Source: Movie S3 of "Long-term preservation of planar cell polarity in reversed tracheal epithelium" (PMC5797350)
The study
The authors cut a segment of three cartilages out of the trachea of adult male Wistar rats and sew it back either the original way round (control group) or end-for-end reversed (inversion group), then examine planar cell polarity in the lining epithelium.

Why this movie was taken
It is part of the measurement of ciliary beat in individual cells. Strips of trachea taken 2 months after surgery were stained with FITC-wheat germ agglutinin (green) to make cilia visible, and the luminal surface was filmed by fluorescence microscopy with a high-speed camera at 125 frames/s. Labels name the group and the region (normal or treated, i.e. the replaced segment); playback is marked ×0.5. Scale bar 25 µm. The caption mentions only the control group, but the first frame is labelled control group, normal region, and the last inversion group, treated region, so the file seems to join several clips; which others it includes is unsure. The image direction of pharynx and lung is not stated.

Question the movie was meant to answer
In which direction do the cilia beat in each group and region?

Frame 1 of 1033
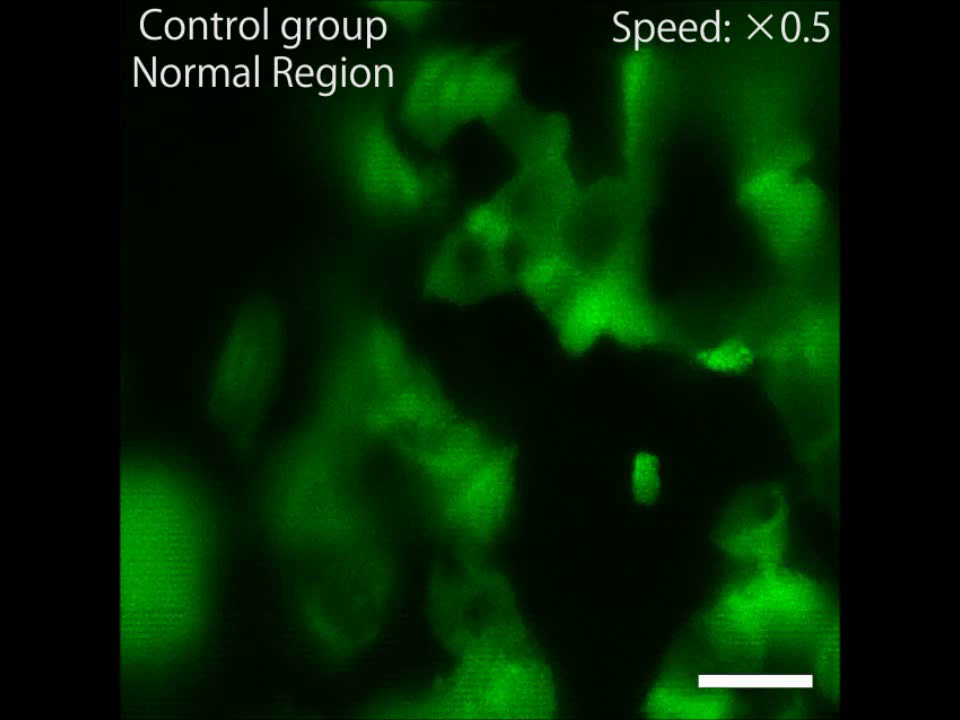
The tracheal lining here is a mosaic of multiciliated cells among cells with few or no cilia. WGA binds sialic acid and N-acetylglucosamine on the ciliary surface (PMC7468155), so the bright patches are probably ciliary tufts, although mucus and the glycoproteins of unciliated cell tops can bind it too. The patches join into irregular islands around a dark, apparently unciliated area tens of micrometres wide. One compact body in it, about 5 by 12 µm, could be the tuft of a single cell, a stained cell top or a clump of mucus. Several patches are blurred, so the surface probably lies at different depths.

In healthy airways, dynein motors bend each cilium through an effective and a recovery stroke, typically 10–20 times a second, moving mucus toward the pharynx. Direction is set by basal body orientation within each cell, which core planar polarity proteins such as Vangl and Frizzled align with neighbouring cells and the organ axis. Reversing a segment asks whether its cells keep their original polarity or adopt that of the host; the control graft separates this from the effects of surgery.

This unreplaced region of a control trachea provides the baseline. At 125 frames/s, individual strokes should be resolvable, but a single frame shows only where the stain is, and neither beating nor its direction can be read yet.

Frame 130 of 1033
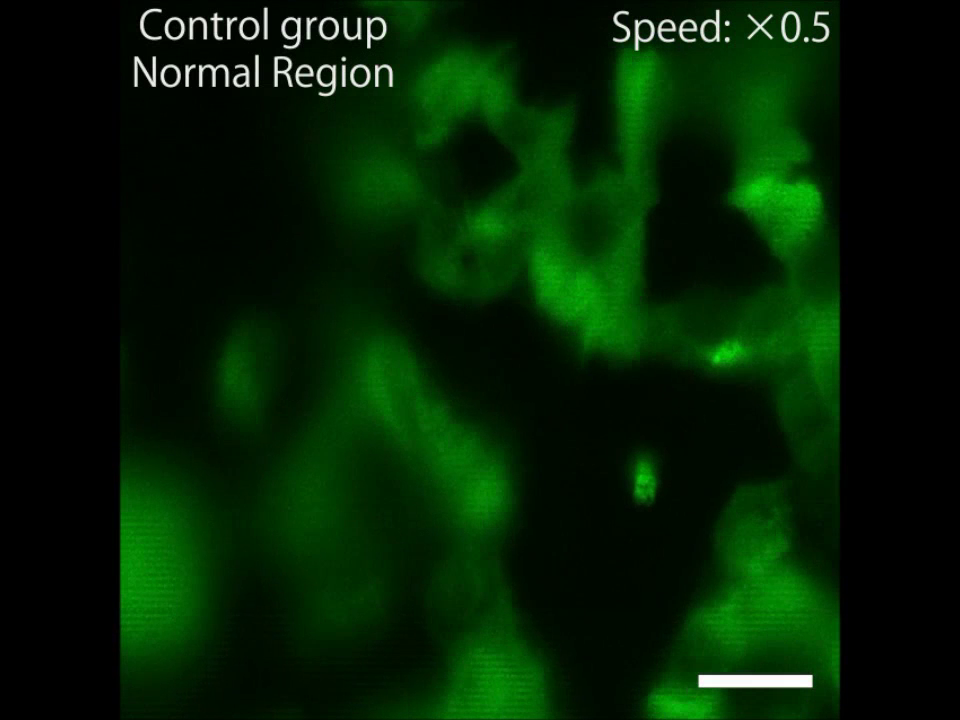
The ciliated cells are beating in place: dynein-driven bending repeatedly changes the outline of their tufts while the cells stay where they are. Along the edge of the large island facing the unciliated area, the WGA-stained fringe switches between blunt lobes and sharp points, and the bright zone within it shifts and returns. The small dark spots inside the island hold their positions and are probably the tops of non-ciliated cells, such as secretory cells. Such to-and-fro movement around fixed landmarks supports the view that these patches are mainly cilia, since mucus carried by flow would drift away.

The isolated body in the unciliated area behaves differently. It keeps a fixed outline from beat to beat and only softens slowly at one end, which points to a drift in focus. It is therefore more likely a WGA-stained cell top or adherent mucus than a beating tuft; immotile cilia remain possible.

The fringe repeats about every 4.6 movie frames, so this interval holds about 28 beats. If each frame were one camera frame, that would be 27 beats a second; at 20 ms per frame, as half-speed playback at 25 frames/s would give, it is about 11, close to the 9.8 Hz reported for WGA-stained mouse trachea (PMC8008965). A rhythm alone does not separate effective from recovery strokes, so beat direction remains unresolved.

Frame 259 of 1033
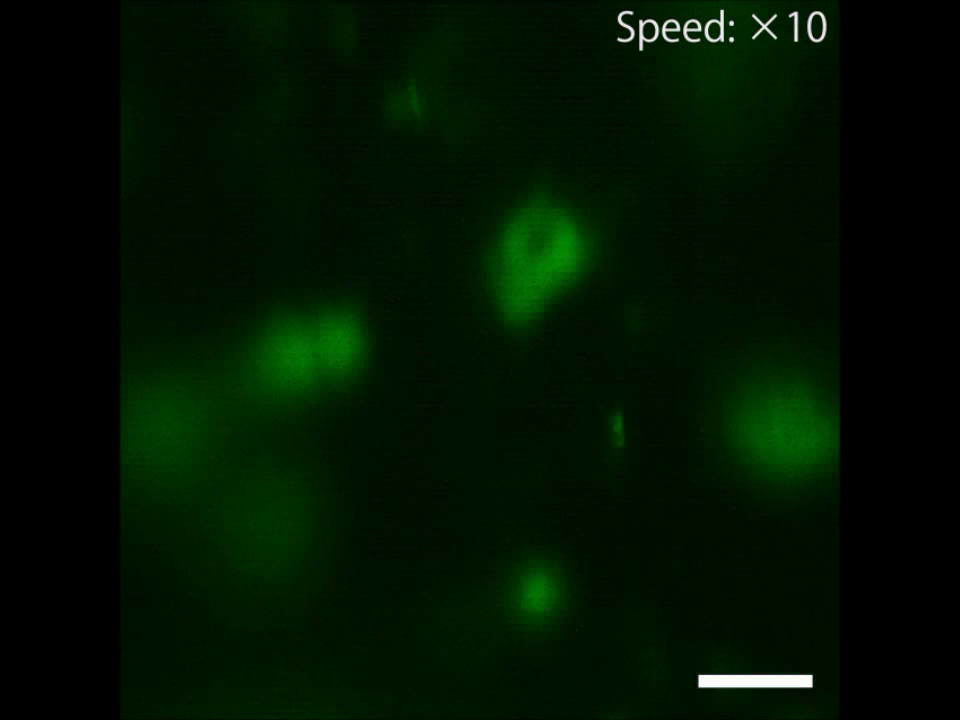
The control cells keep beating in place until the clip ends about two thirds of the way through this interval. Along the island's edge the WGA-stained fringe changes from blunt to toothed and back while its cells stay fixed, as bundles of cilia sweep across. The isolated body still shows no beat, and its slow changes in sharpness fit focus better than ciliary movement. At the very end the image is briefly held, so that stillness is not a pause in beating, and then all outlines soften together where they lie.

The lining then starts to travel under the objective, in a stretch soon marked ×10, so the vanished islands do not mean cilia were lost. Successive views show different WGA-stained patches, and in several of them every patch is smeared along the same axis, as expected when the strip moves during the exposure. The patches are sharp in places, blurred in others, and one has a dark centre; they are probably ciliated or stained cells of uneven height, though some could be mucus. The broad diffuse mass may be tissue far out of focus.

At this playback speed several beats fall between frames, so neither stroke nor transport direction can be read.

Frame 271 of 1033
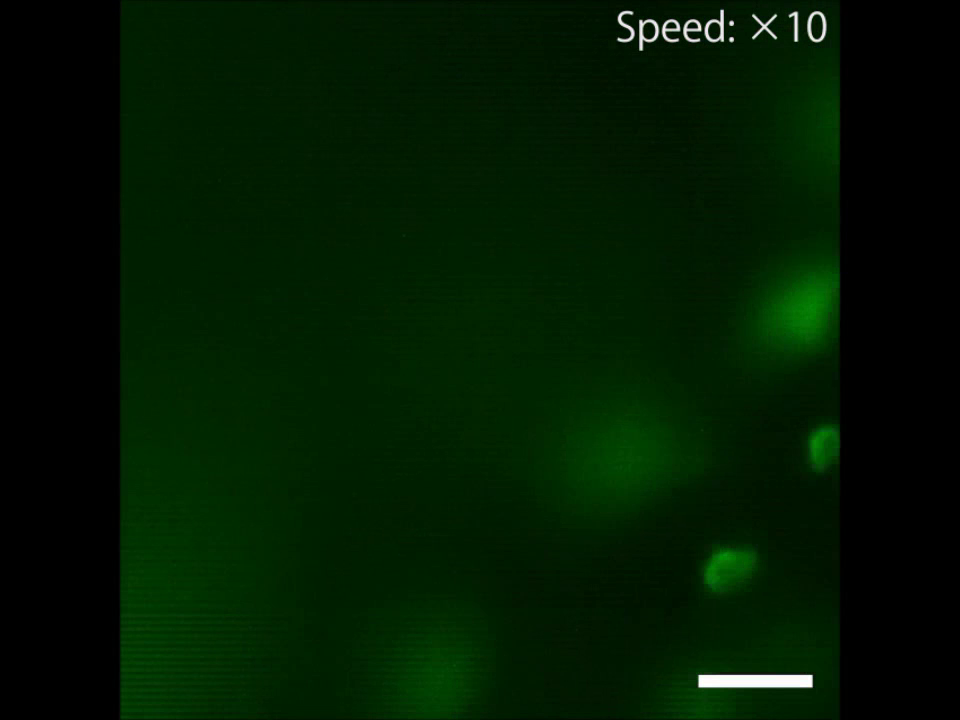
The epithelium itself is probably passing under the objective while the microscopist moves along the strip. These WGA-stained patches are therefore more likely cells fixed in the lining than mucus carried by flow. Early on, large and small, sharp and blurred patches all shift together, by roughly 40 µm and then nearly 60 µm, keeping their mutual spacing. Material drifting in a ciliary current would usually separate, because flow speed varies with height above the surface. A coherent mucus raft remains possible, but the later, more oblique shift also fits stage movement, although matches there are less certain.

Read this way, stained cells here are sparse: compact patches about 10 µm across, the size of one cell, lie among wide areas with little staining. That could mark re-epithelialised lining near a suture line, but uneven depth could also hide cilia. This stretch gives no evidence on beat or transport direction.

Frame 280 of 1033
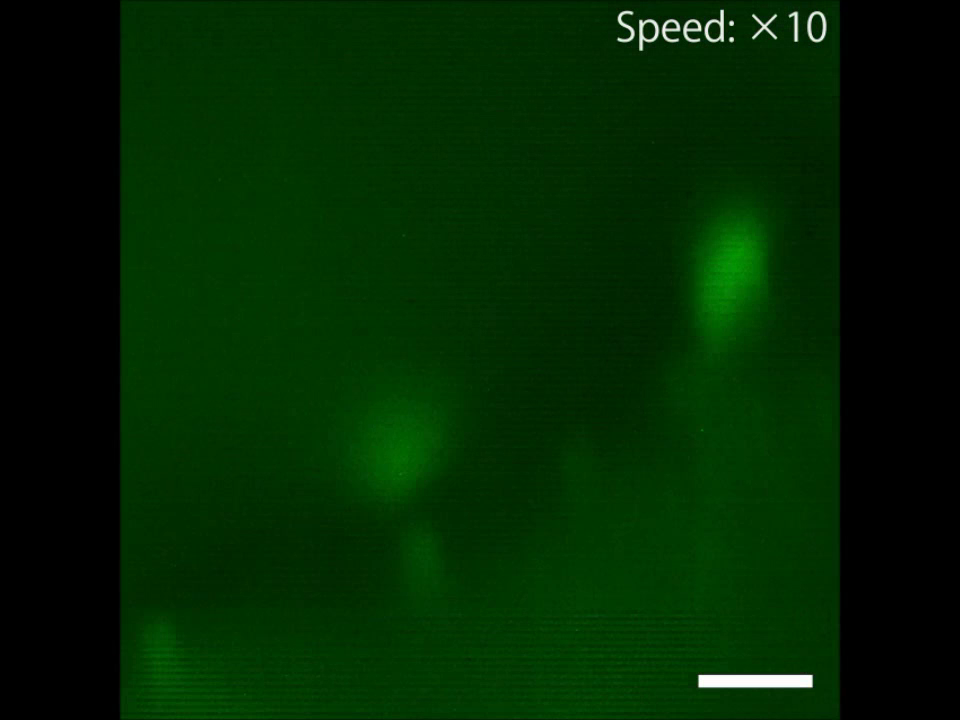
The tracheal lining is probably still being carried past the objective, across a stretch where ciliated cells are few. The WGA-stained patches seen before, including the cell-sized ones with clear outlines, leave the view. Small tufts come and go near one edge, a broad defocused glow passes, and almost bare surface follows. Different patches then appear, several stretched along roughly the same axis, which suggests smear from shared movement rather than a change in cell shape. None can be followed throughout, so drifting mucus or shed cells remain possible.

The clip may connect the normal and replaced segments in one continuous recording, keeping the strip's orientation for comparing beat direction. If so, sparse cilia could reflect incomplete regeneration near the join, but the uneven, largely defocused surface may simply hide them.

At ×10, neighbouring frames are about twenty times further apart than in the ×0.5 clip if the video frame rate is unchanged, so several beats could fall between them. Neither stroke nor transport direction can be read.

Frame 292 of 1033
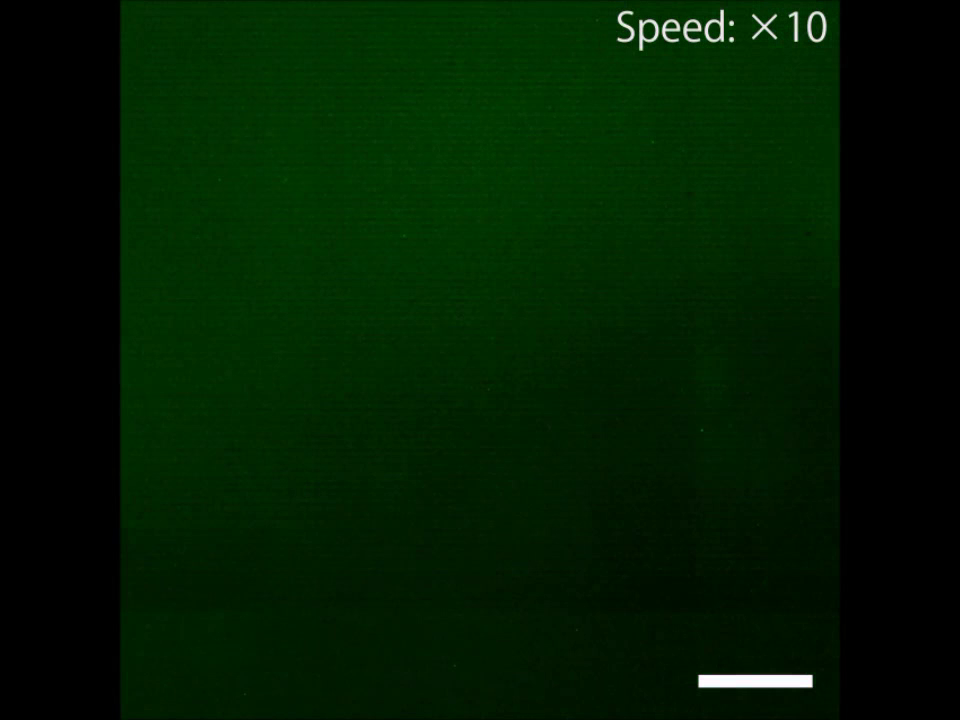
The lining crossing the view remains patchy: WGA-stained clusters alternate with stretches where WGA marks little. Two bright bodies appear, one with a crisp, angular lower edge and small faint spots nearby. They give way to two blurred ones, then to almost nothing. At roughly 20 by 25 µm, these bodies exceed a single cell, so each is probably a small group of neighbouring cells, ciliated or only surface-stained. The angular edge would suit a border with poorly stained cells, though a folded clump of mucus could look similar.

Cells do not lose their cilia within a few seconds, so the near-empty view most likely means a different or out-of-focus piece of surface, not a change in the epithelium. The first pair and the second are spaced differently, so they are different patches. The second pair, however, shifts by about 14 µm with its spacing kept to about 2 µm, which modestly strengthens the reading that the strip is being moved. Beat direction remains unresolved.

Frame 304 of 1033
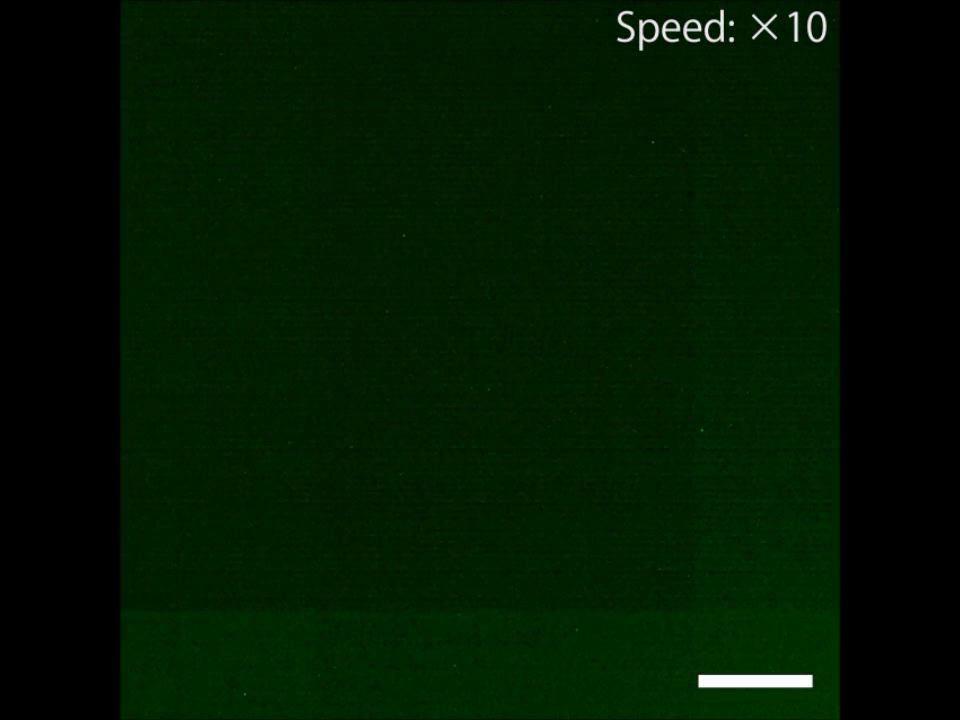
No ciliated cell can be made out in this interval, so the stretch of lining in view is either poor in cilia or lies outside the focal plane. The broad WGA glow left by the last patches fades to almost nothing, then a weaker glow returns from the opposite side. That order suggests that one out-of-focus stained area leaves and another approaches, as expected if the strip is still moving past the objective, though drifting mucus could do the same. The tiny specks keep exactly the same positions as the glow changes, so they are camera pixels rather than stained particles and cannot report flow.

A join would be a plausible place for such a gap: in injured airways, basal cells first cover the wound and ciliated cells differentiate later. A fold or ridge at the suture could equally drop the surface out of focus. Nothing here shows which it is, and beat direction remains unresolved.

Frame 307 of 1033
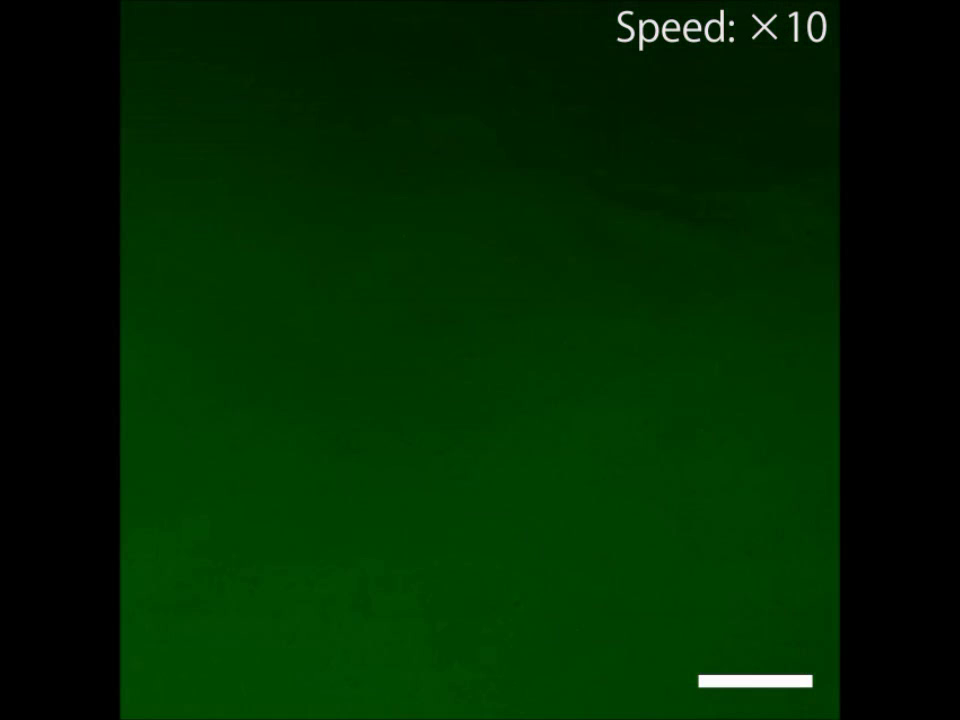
A WGA-stained stretch of the lining is probably coming under the objective while still well out of focus. The weak glow that had begun to return now spreads over most of the view, strongest on the side where it first appeared and fading toward the opposite corner. This supports the earlier idea that one stained area left and another is arriving. Cells cannot grow cilia in the second or so this probably represents, so the rise reflects a change in which surface, or what depth, is being imaged.

No tuft or cell border can be made out within the glow, so ciliated cells and a sheet of WGA-binding mucus would look alike here. A faint dark oblique streak, about 30 µm long, crosses the dim side. It could be a shallow fold or a gap between stained areas, but it is barely above the compression texture. Neither ciliary beating nor transport direction can be read.

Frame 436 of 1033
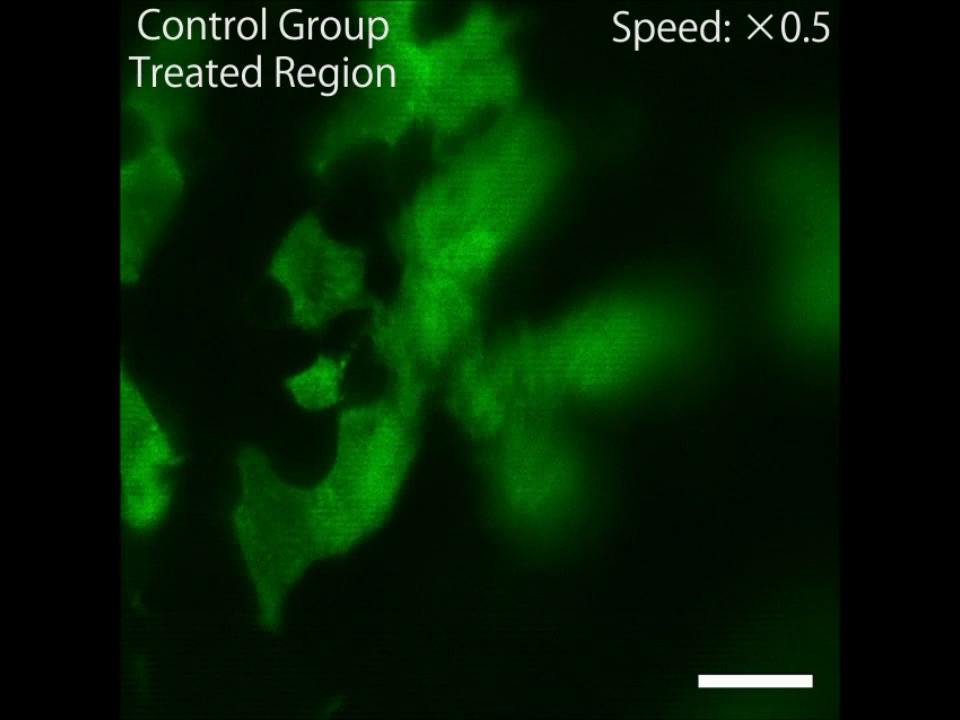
The lining moves on past a broad out-of-focus glow and a brightly stained, fine-textured sheet, probably a fold or a mucus layer near the join, before reaching the replaced segment. There WGA marks well-defined islands and angular patches, some joined by narrow bridges, among dark, probably non-ciliated cells. Three islands shift together by about 57 µm between successive views with their spacing kept, which settles that this is tissue carried under the objective rather than drifting mucus. The lining of the control graft is therefore well stained two months after surgery, but whether its cells survived the graft or regrew cannot be told here.

In the slower, labelled clip that follows, the whole lining still creeps about 38 µm further along the same axis, sharp and blurred patches together, so the strip or stage is settling rather than responding to a ciliary current. Relative to their cells, the WGA-stained edges of the large islands turn jagged or smooth and bright bands within them move, and a beaded strand beside a compact patch about 12 µm across fades and returns. These changes suggest beating, though focus also changes. Staining alone does not prove cilia, since a sharp-edged patch could be a stained cell top, and samples this far apart cannot give stroke direction.

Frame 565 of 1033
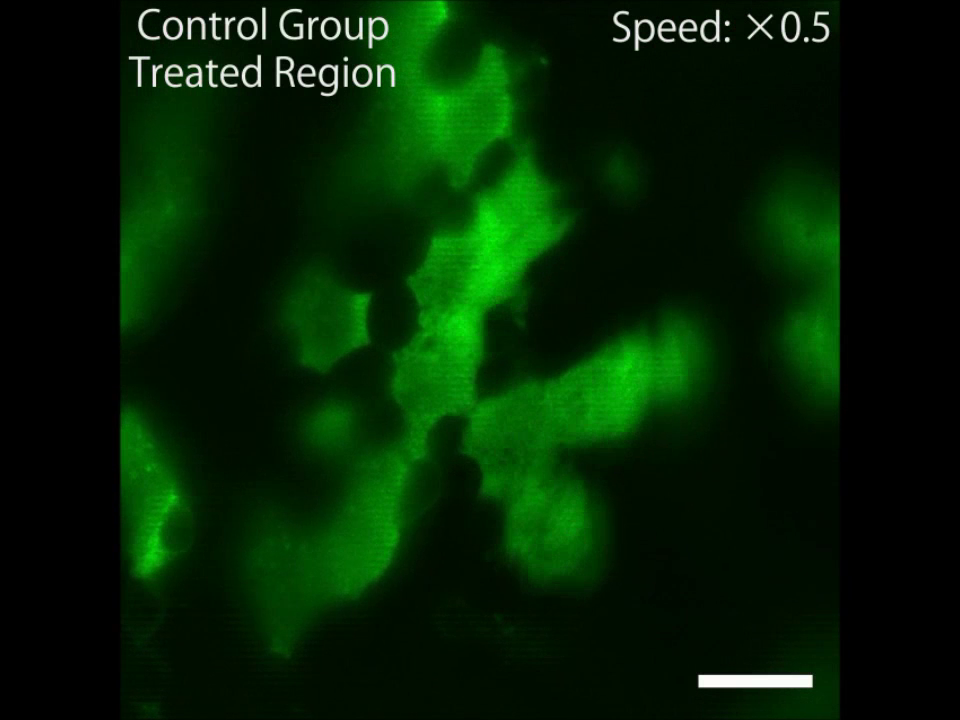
The grafted cells keep beating, and now that the strip has come to rest their motion can be separated from the tissue's. The whole field first drifts back about 9 µm, opposite to its earlier creep, then the pentagonal patch and its dark neighbours hold position. The compact patch blurs while the forked island sharpens, a change of focal depth rather than loss or gain of cilia.

Against these fixed borders, the forked island's fringe becomes finely toothed, then notched, while a spur appears beside the central island. Once the tissue is still, these islands fluctuate by about 7–9% roughly every 4–5 frames, the same rhythm as in the unreplaced lining. The pentagonal and compact patches fluctuate by less than 2%, so they are probably unciliated cells with WGA-binding tops, or cells whose cilia are still. Stain therefore overstates the ciliated area. The oval dark cells, about 10 µm wide with faint rims in places, are probably other non-ciliated, perhaps secretory, cells bulging between ciliated ones.

The moving fringe probably consists of cilia sweeping over neighbouring cells, and oblique streaks within the forked island suggest bundles sharing an axis. That would fit local alignment of basal bodies, but an axis does not reveal which way the effective stroke goes, and surface tilt could expose one edge preferentially.

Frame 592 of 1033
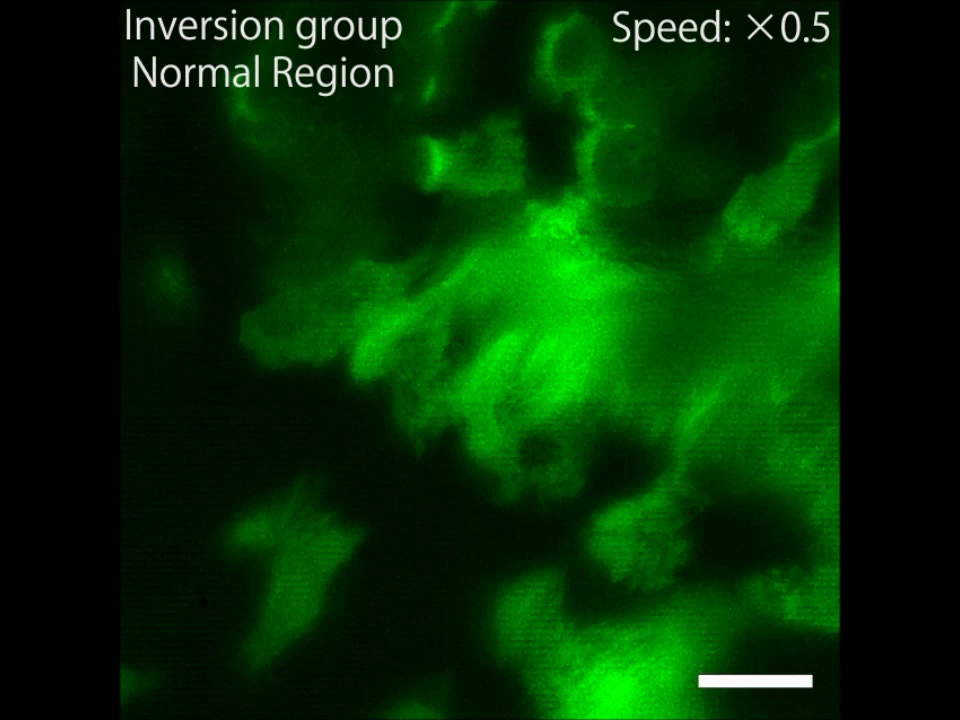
The grafted control cells keep beating until their clip ends, with the lining now practically still. The scalloped borders against the oval dark cells hold fixed, while the opposite fringe of the central island alternates between pointed, blunt and toothed. In the forked island a bright band moves outward along one arm, dissolves, and brightness then re-forms nearer its base. Rapid local changes beside unchanging edges favour ciliary bending over focus. Successive views here may be only about half a beat apart, so the band's outward shift cannot be read as stroke direction.

The movie then cuts to unreplaced lining in the inversion group, that group's internal baseline. WGA again marks irregular islands among dark cells, so patchiness alone does not mark grafted tissue. Some roundish cells about 15 µm wide are only rimmed, probably non-ciliated cells edged by neighbouring cilia. Many streaks share an oblique axis, but some reach nearly 20 µm, longer than an airway cilium, suggesting bundles spanning cells or mucus strands. This single view shows neither beating nor its direction.

